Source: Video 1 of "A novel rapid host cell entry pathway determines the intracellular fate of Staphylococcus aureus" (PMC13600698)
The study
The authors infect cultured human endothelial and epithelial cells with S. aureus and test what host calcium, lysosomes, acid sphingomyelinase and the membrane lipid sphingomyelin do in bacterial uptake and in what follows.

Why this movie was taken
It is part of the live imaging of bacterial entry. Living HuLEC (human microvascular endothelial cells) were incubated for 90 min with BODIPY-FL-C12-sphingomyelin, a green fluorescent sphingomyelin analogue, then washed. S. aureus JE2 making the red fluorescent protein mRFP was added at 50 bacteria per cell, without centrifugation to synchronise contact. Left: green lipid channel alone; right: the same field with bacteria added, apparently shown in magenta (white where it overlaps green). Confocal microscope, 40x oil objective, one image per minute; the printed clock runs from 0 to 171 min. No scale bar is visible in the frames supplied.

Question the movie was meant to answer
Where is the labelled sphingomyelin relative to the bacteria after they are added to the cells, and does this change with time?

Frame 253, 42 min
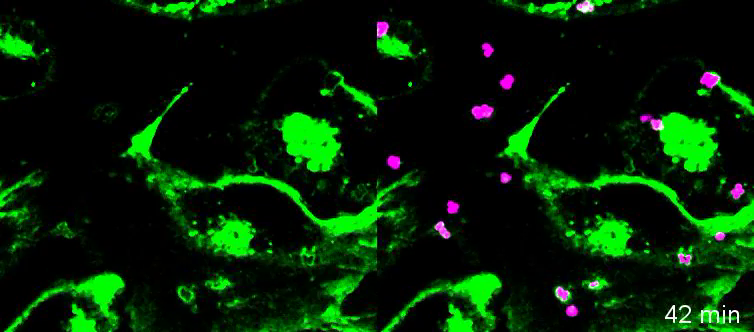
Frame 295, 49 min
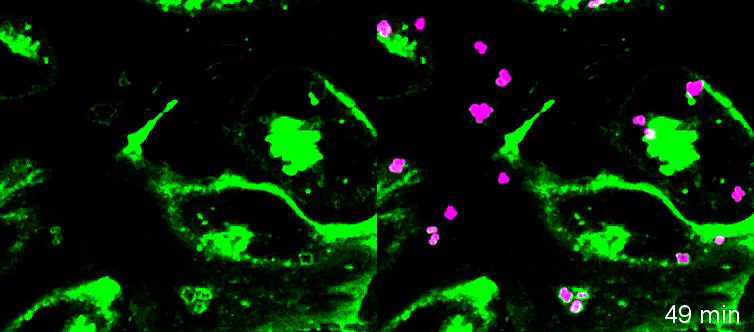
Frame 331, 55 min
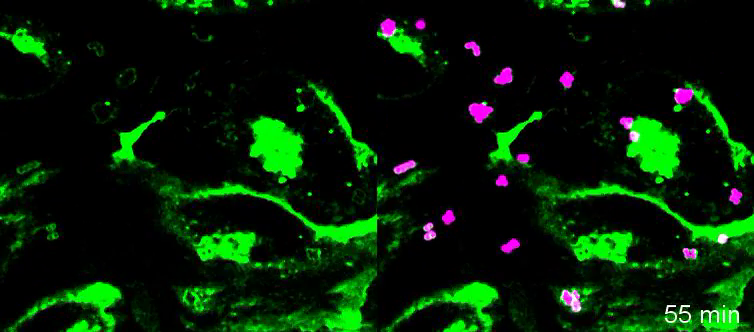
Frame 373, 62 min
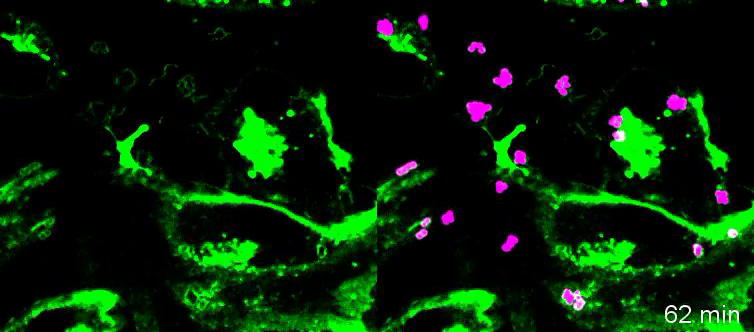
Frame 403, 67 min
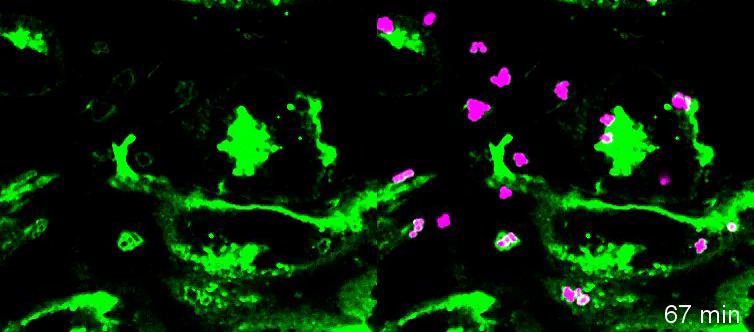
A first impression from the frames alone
One clump is repeatedly ringed and reopened for two hours without lasting enclosure. Seen: a loop starts at 42 min and fades, returns at 75 and opens by 78, returns faintly at 96-104, forms a clear spacious ring at 111-114, breaks by 116-118, reforms partly at 122-131 and ends as a one-sided strand. Inference: this resembles frustrated engulfment of cargo too large to seal, or cycles of vacuole rupture and repair. Smaller groups elsewhere were wrapped in a few minutes, so clump size could set a limit for closure.

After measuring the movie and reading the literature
Bacterial clump's lipid ring dims but mostly persists
One clump of staphylococci that seemed to be wrapped and released again and again by a human cell keeps at least a faint lipid rim on its far side in 85 of 104 one-minute images; the rim's brightness changes a lot, for a reason this single optical slice cannot show.

What cannot be tested comes first. This movie has one optical plane and no stain that separates inside from outside, so it cannot say whether the clump is sealed, held in an open cup or released. Figure 3A was not available. No other movie supplied can repeat the event.

When S. aureus touches a labelled endothelial cell, sphingomyelin-bearing membrane lines it. The first reader saw one clump ringed, released and ringed again, and proposed cargo too large to seal or a vacuole that breaks and heals.

The bright episodes are real: a loop at 75 min, a wide ring at 110-115, dimming, and a final one-sided strand. The gaps between them mostly are not. A dim rim is there from 28 min. On the side away from the bright cell margin, it covered at least 90% of the arc in 85 of 104 minutes at the lowest threshold, and fell below 70% in four. At stricter thresholds the count is 58 and 27 of 104, so the dimming is strong. An equal band just outside reached 90% in none of 104 minutes. In the 29 dimmest minutes the rim still covered 0.89 of the arc against 0.22 outside. A free clump gives about zero, and other bacteria go from zero to one when lined. More than half of all green pixels are clipped to black, which makes a faint rim vanish to the eye.

Why brightness changes is untested. Whole-field focus does not follow it. More labelled membrane was in the plane during the flare. I had supposed the retracting margin bunched into view, but margin size and length did not track rim brightness. Local tilt or folding, or a single swelling of a loose phagosome at 109-118 min, both remain. At the end part of the merged clump lies outside the arc.

Size finds no support as the limit: 14 of 20 large and 12 of 18 small tracks were lined, rho -0.10, p 0.56. The test is weak, since tracks merge and bright organelles interfere, so a limit is not excluded.

The source passages report rapid engulfment and a 30-min association curve, not this behaviour. The nearest paper opened shows size-limited uptake of aggregates by neutrophils; another links sphingomyelin exposure to vacuole breakage.

Verdict for this one clump: repeated opening is mostly an appearance created by a dim rim on a clipped display. The lining is the behaviour the paper already describes. Only the flare stays open, and a z-stack with an impermeant stain would settle it.

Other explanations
1. Frustrated engulfment, size limits closure (about 15%). For: uneven rim, 4 gap minutes, bacteria outside the arc at the end. Against: rim mostly persists; across 38 tracks area did not predict lining (rho -0.10, p 0.56), nor in 8 tracks in the upper-left region (rho -0.17, p 0.69). Counts: at least 90% lined (>8) in 14 of 20 tracks of 200 px or more and 12 of 18 smaller ones. Both slopes are slightly negative and the tests are weak: some tracks are the same clump after merging, nearby Golgi or margin inflates values, and the groups are lined bacterium by bacterium (track 37). A limit is not excluded.
2. Vacuole rupture and repair cycles (about 5%). For: fast dimming at 114-118 min. Against: rim at 116-118 still covers 0.93 at >8 (outer band 0.43); no rupture reporter; source gives escape at 3-4 h.
3. A single real swelling and collapse of a loose phagosome at 109-118 min (about 15%, depth untested). For: 4 px gap, extra local green, and no link to margin length. Against: one event in one plane.
4. Whole-field focus drift or red bleed-through: not supported. Clipped display contributes to the apparent openings; compression halo is limited by the outer-band control.

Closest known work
Nearest opened: PMC7568703: neutrophils engulf bacterial aggregates, including S. aureus, less often as size grows, consistently only to about 5 um. Same size idea; differs in cell type and lack of membrane-lipid imaging. What is left as new here: at most one loose-rim flare in one endothelial cell.
PMC13600698 (source, opened): same movie; association with labelled SM, not single-clump dynamics.
PMC7416114 (opened): SM exposure precedes catastrophic breakage of vacuoles around Gram-negative bacteria, repair judged inefficient; bears on the rupture rival; other bacteria and reporter.
Abstract only: PMC6549298 (live frustrated phagocytosis of asbestos by macrophages); PMC3197191 (whole Bartonella aggregates internalised as invasomes); PMC7580998 (12% of Listeria stay in vacuoles over an hour).

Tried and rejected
Margin bunching as the driver of brightness: measured, no correlation, so reduced to an untested possibility. Size threshold: no relation found, weak test. Whole-field focus: no correlation; a first rho of 0.39 with sharpness vanished when the clump's surroundings were excluded. Agreement with other rims: mostly none, but track 12 rho 0.20 (p 0.04) and track 28 rho 0.35 (p 0.05) among the tracks tested, uncorrected. Bleed-through: free bacteria give no rim. All-round closure rejected because the bright margin distorts it. After about 115 min masks merge with a second clump, so later numbers are less secure.

